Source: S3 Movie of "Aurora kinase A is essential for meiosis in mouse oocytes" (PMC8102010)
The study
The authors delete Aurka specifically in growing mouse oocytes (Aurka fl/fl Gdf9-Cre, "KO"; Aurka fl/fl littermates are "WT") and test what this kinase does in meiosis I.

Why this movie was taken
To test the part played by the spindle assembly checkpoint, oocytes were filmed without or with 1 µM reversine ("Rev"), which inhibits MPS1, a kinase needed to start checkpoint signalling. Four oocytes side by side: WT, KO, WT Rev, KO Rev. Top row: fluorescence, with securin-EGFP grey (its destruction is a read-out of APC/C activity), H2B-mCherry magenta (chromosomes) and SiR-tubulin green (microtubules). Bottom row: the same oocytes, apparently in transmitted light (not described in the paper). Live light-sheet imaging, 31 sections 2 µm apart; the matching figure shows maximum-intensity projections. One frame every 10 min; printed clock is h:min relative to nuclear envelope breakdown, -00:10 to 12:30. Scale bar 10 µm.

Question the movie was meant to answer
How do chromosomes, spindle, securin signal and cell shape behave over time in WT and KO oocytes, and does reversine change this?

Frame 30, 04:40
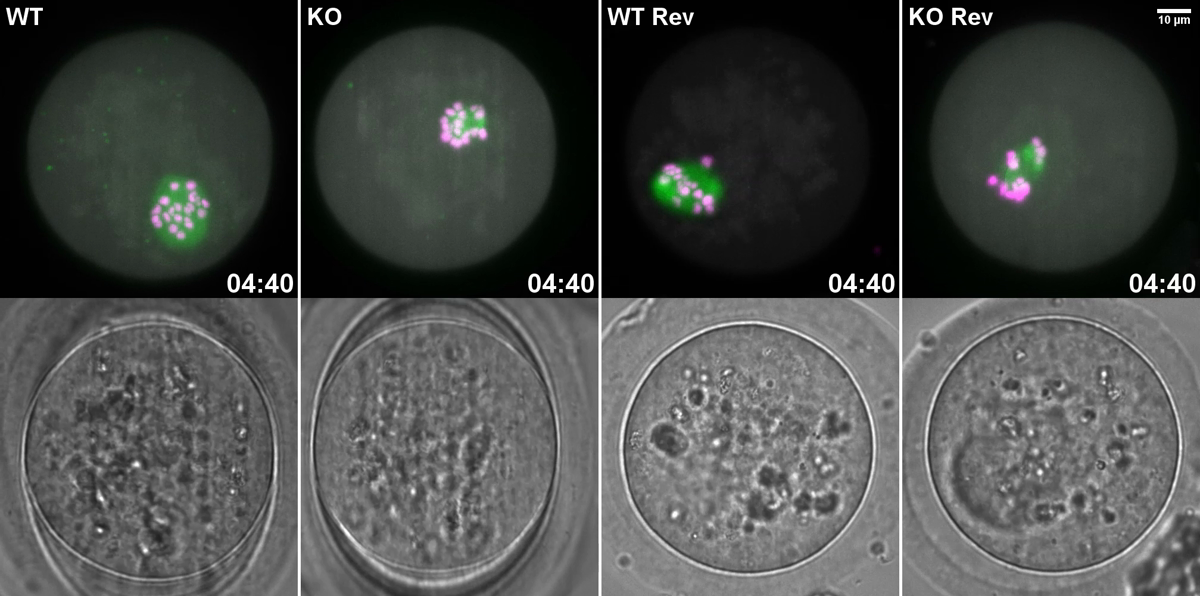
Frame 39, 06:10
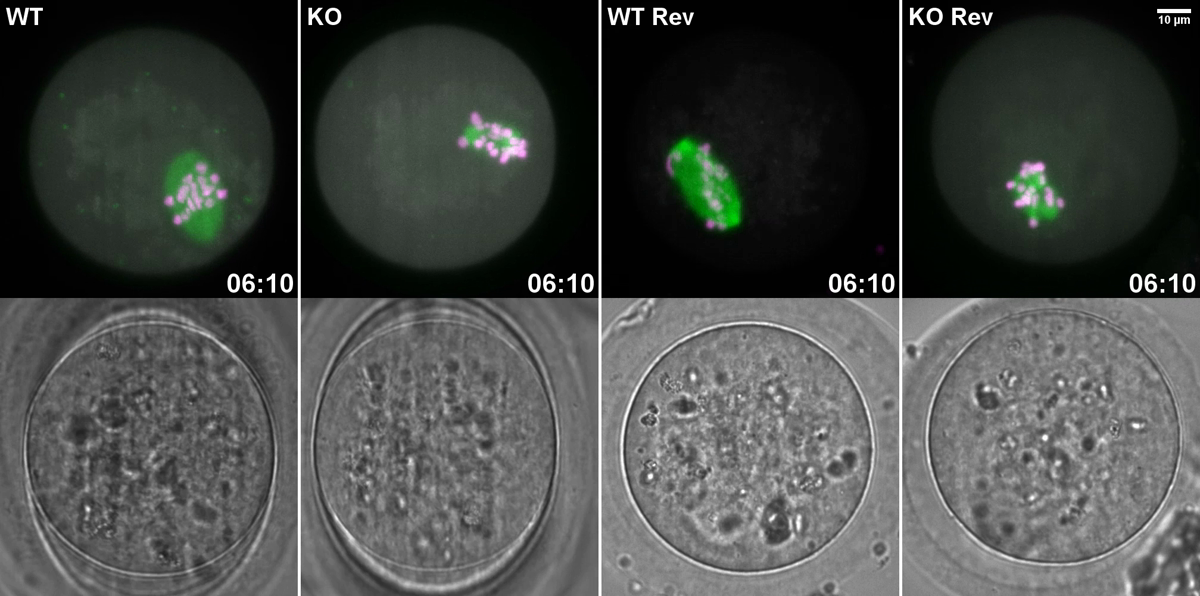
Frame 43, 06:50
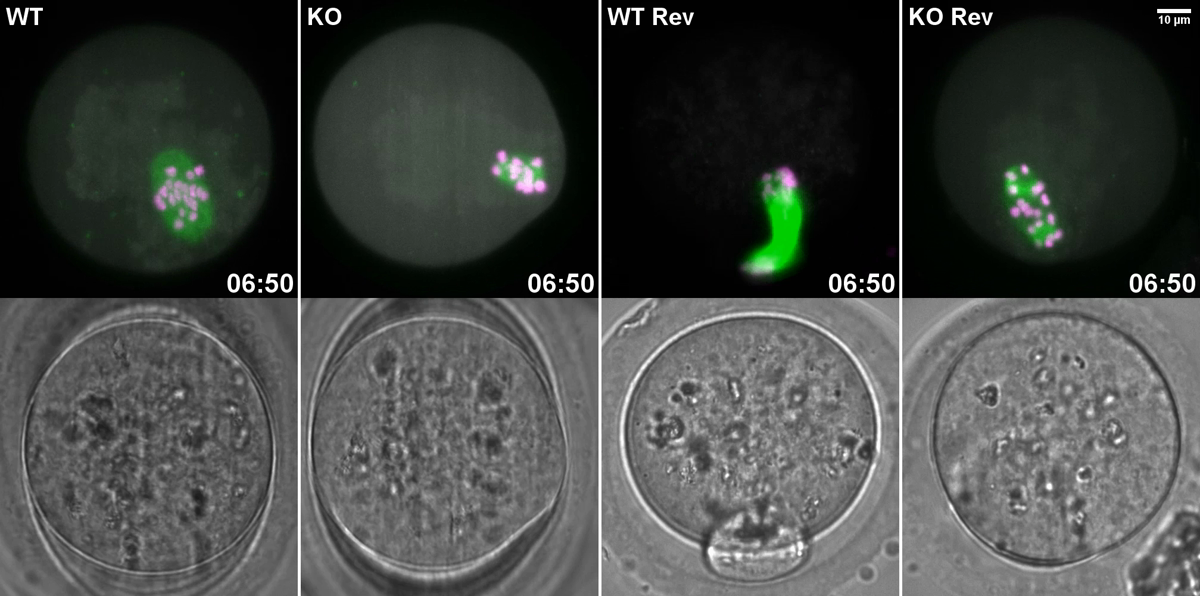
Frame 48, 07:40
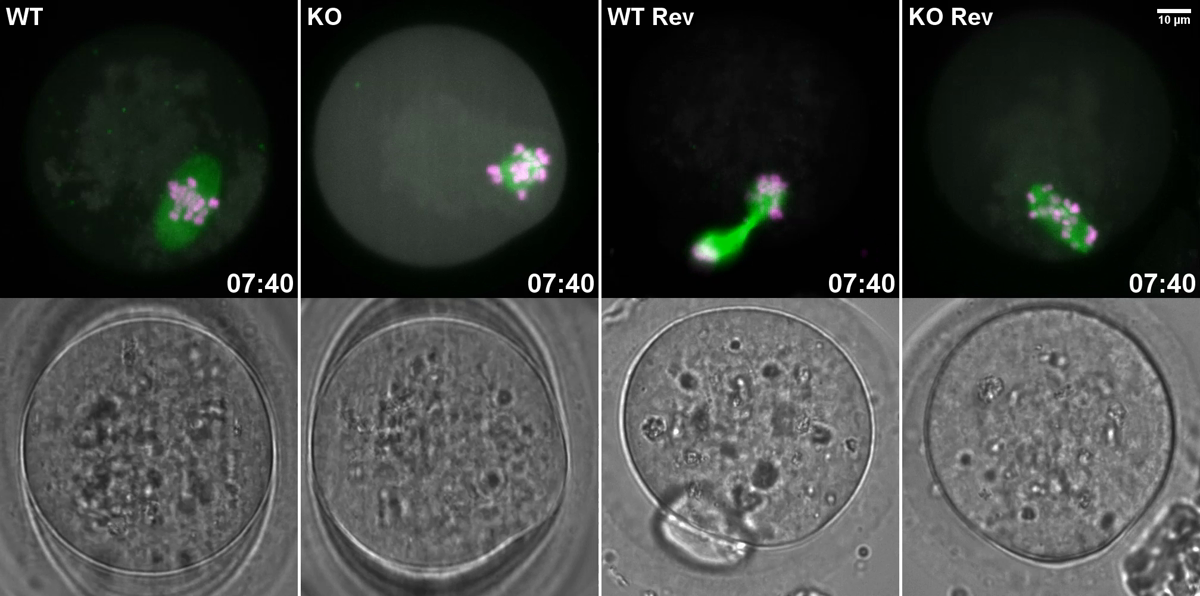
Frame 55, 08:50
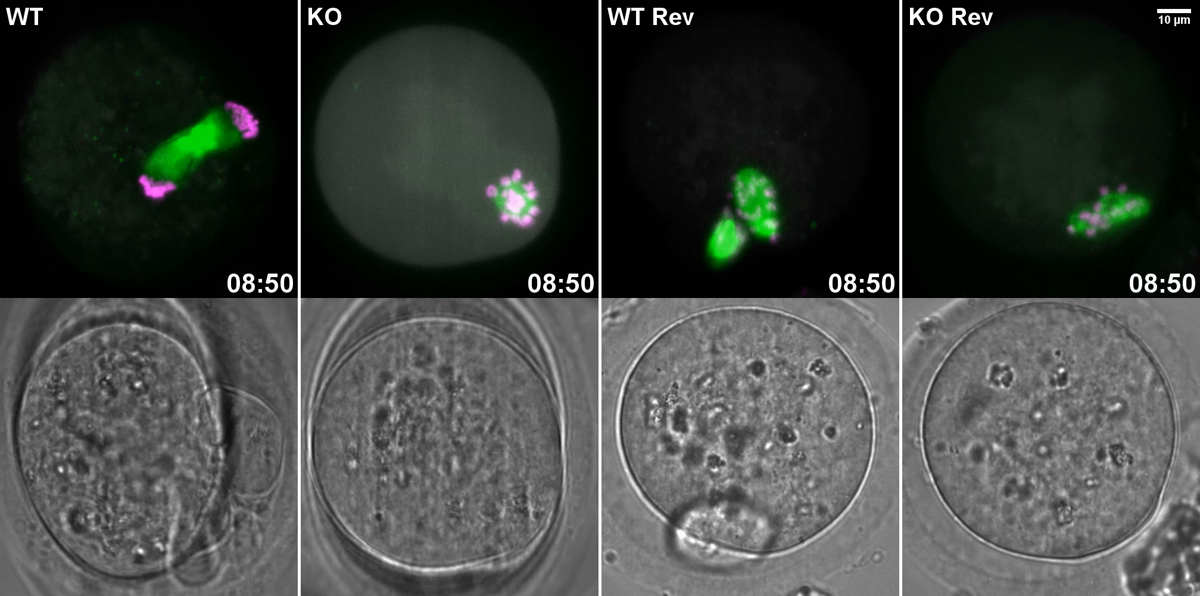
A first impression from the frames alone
Homolog separation lags securin loss far longer in WT Rev than in WT. Seen: WT Rev is at about half its securin peak by 04:10 and under 20% by 06:10, yet its homologs part only at 06:20, about 130 min after the half-loss point. The WT reaches half at 07:20 and separates at 08:00, about 40 min later. Known: separase is restrained by securin and also by cyclin B1-CDK1, and cohesin cleavage needs suitably modified and accessible Rec8. Inference: securin loss alone does not time anaphase here. A second limit may persist when the checkpoint is bypassed early, such as slower cyclin B1 loss, endogenous securin outlasting the reporter, or Rec8 or spindle readiness. This could also partly explain why KO Rev does not separate its homologs. One cell per condition, and reporter levels differ.

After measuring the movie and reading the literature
Securin falls long before chromosomes part under reversine
In one mouse egg cell treated with a checkpoint blocker, the brake protein securin was half gone about 2.5 hours before paired chromosomes split, against about one hour in one untreated cell; slower securin loss explains part of the gap, and the rest is unexplained.

Homologous chromosomes part when separase cuts cohesin. Securin and cyclin B1-CDK1 each restrain separase, and APC/C destroys both. The reader saw that a WT oocyte with MPS1 inhibited lost securin long before its homologs parted, and suspected a second limit on anaphase. The tests that would decide this (cyclin B1, a separase sensor, Rec8, matched reporter dose) cannot be run on these movies.

The observation holds in the one pair available. Securin reaches half its peak at about 04:10 in WT Rev and 07:20 in WT; bivalents split at 06:20 and 08:00. With the floor subtracted the lag is 143-151 min against 50-58 min over nine measurement variants.

Part of this is slower loss: 0.25-0.30 of range per hour in WT Rev, 0.38-0.46 in WT. The paper plots the same direction in more cells (Fig 7E). Slope alone, however, lengthens the WT lag only to about 88 min. The shape differs too: WT separates in steep fall (a drop of 0.41-0.44 in the last hour), while 3 of 3 separating reversine cells, two of them KO, do so on a flat tail (0.07-0.14). I therefore withdraw a common end-of-fall rule. The tail is only a few grey levels, there is one untreated cell, and reporter dose is unknown. Against the contrast, Fig 7D and 7G suggest population lags of about 2 h and 1.3-1.8 h.

My preferred account, at about 55%, is early and slow destruction of mostly free securin. Mouse oocytes hold a 3-4-fold excess of securin over separase, the free pool goes first, loss begins more than 2 h before separase acts, and reversine keeps the order (PMC8280194). The pool lost here was not identified. A second limit remains possible: cyclin B1-CDK1 can hold separase without securin (PMC12017502). Late MPS1 inhibition makes securin loss start faster (PMC5454377), so the slow fall probably reflects early timing or reporter dose; that is inference.

The lag does not explain KO Rev arrest: the one arrested oocyte measured reaches 10% at 484-507 min, between the two that separate, yet is undivided at 750 min. The authors also conclude that APC/C activity does not explain it.

The ingredients are plotted in Fig 7, and the early loss of securin is known. What is left is a small open residue, seen in one WT Rev cell and echoed in two KO Rev cells.

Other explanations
1. A second, securin-independent limit (cyclin B1-CDK1, Rec8, spindle readiness). For: 3 of 3 reversine cells separate after securin has nearly levelled off (last-hour drop 0.07-0.14 against 0.41-0.44 in WT); two off-plate bivalents near a WT Rev pole until 06:10; cyclin B1-CDK1 can hold separase when securin is gone (PMC12017502, PMC8280194, PMC12436617). Against: none of these was imaged; only 1 WT for comparison; two of the three cells are KO. About 25%.
2. Reporter dose: more exogenous securin takes longer to clear. Peak 70 versus 56 grey levels, but display scaling is unknown. About 20%; can coexist with the others.
3. Variation in a chosen pair. Fig 7D with 7G gives lags of about 2 h (WT Rev) and 1.3-1.8 h (WT), a much smaller contrast than in the movie. Averaging of unsynchronised WT cells blurs this. About 30% that the contrast largely vanishes per cell.
4. Background or bleaching: under 5%. Contrast survives floor subtraction and 9 measurement variants; untreated KO falls only from about 68 to 53.
5. The lag explains KO Rev arrest: not supported. The 1 arrested oocyte measured reaches 10% at 484-507 min, between the two that separate (437-450, 523-542), and is still undivided at 750 min.

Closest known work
Nearest: PMC8280194 (opened). Same: securin loss starts >2 h before separase activity; free excess first; reversine (100 nM) advances loss and keeps the order. Left as new: only a longer half-loss-to-anaphase interval, with a flat securin tail, under early reversine, in 1 WT Rev cell (plus 2 KO Rev) against 1 WT.
PMC5454377 (opened): late Mps1 inhibition (AZ3146 at 7.5 h) gives a faster start of securin loss; here, with reversine from early on, loss is slower.
PMC6416240 (opened): cyclin B1 has the same two-pool order; reversine makes Y170A and D-box mutants fall almost together.
PMC12017502 (opened): securin or cyclin B1-CDK1 alone suffices to restrain separase in meiosis I.
PMC12436617 (opened): securin-null oocytes activate separase on time; cyclin B1 loss is completed later than securin.
PMC3969274, PMC8358270: search hits, not opened.

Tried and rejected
- My first claim, that all four cells separate at the same point near the end of the fall (20-60 min before the minimum), is withdrawn as a rule: with a 1% floor criterion the interval is WT 30-60, WT Rev 30-40, KO Rev 20-30 and 0-10 min, and onset lies 66-80% of the way through the loss (t90 to floor) in WT against 86-100% in the three reversine cells.
- Slope as the full explanation: rejected (88 of 150 min).
- Artefact of mask, floor, spindle pixels or onset choice (06:20 or 06:30): rejected.
- Lag as cause of KO Rev arrest: rejected in the 1 arrested cell.
- KO Rev (S3) and KO MI (S4) look like the same oocyte (same debris, half-loss 363 min), so counted once.
- Absolute levels across panels: not used, scaling unknown.

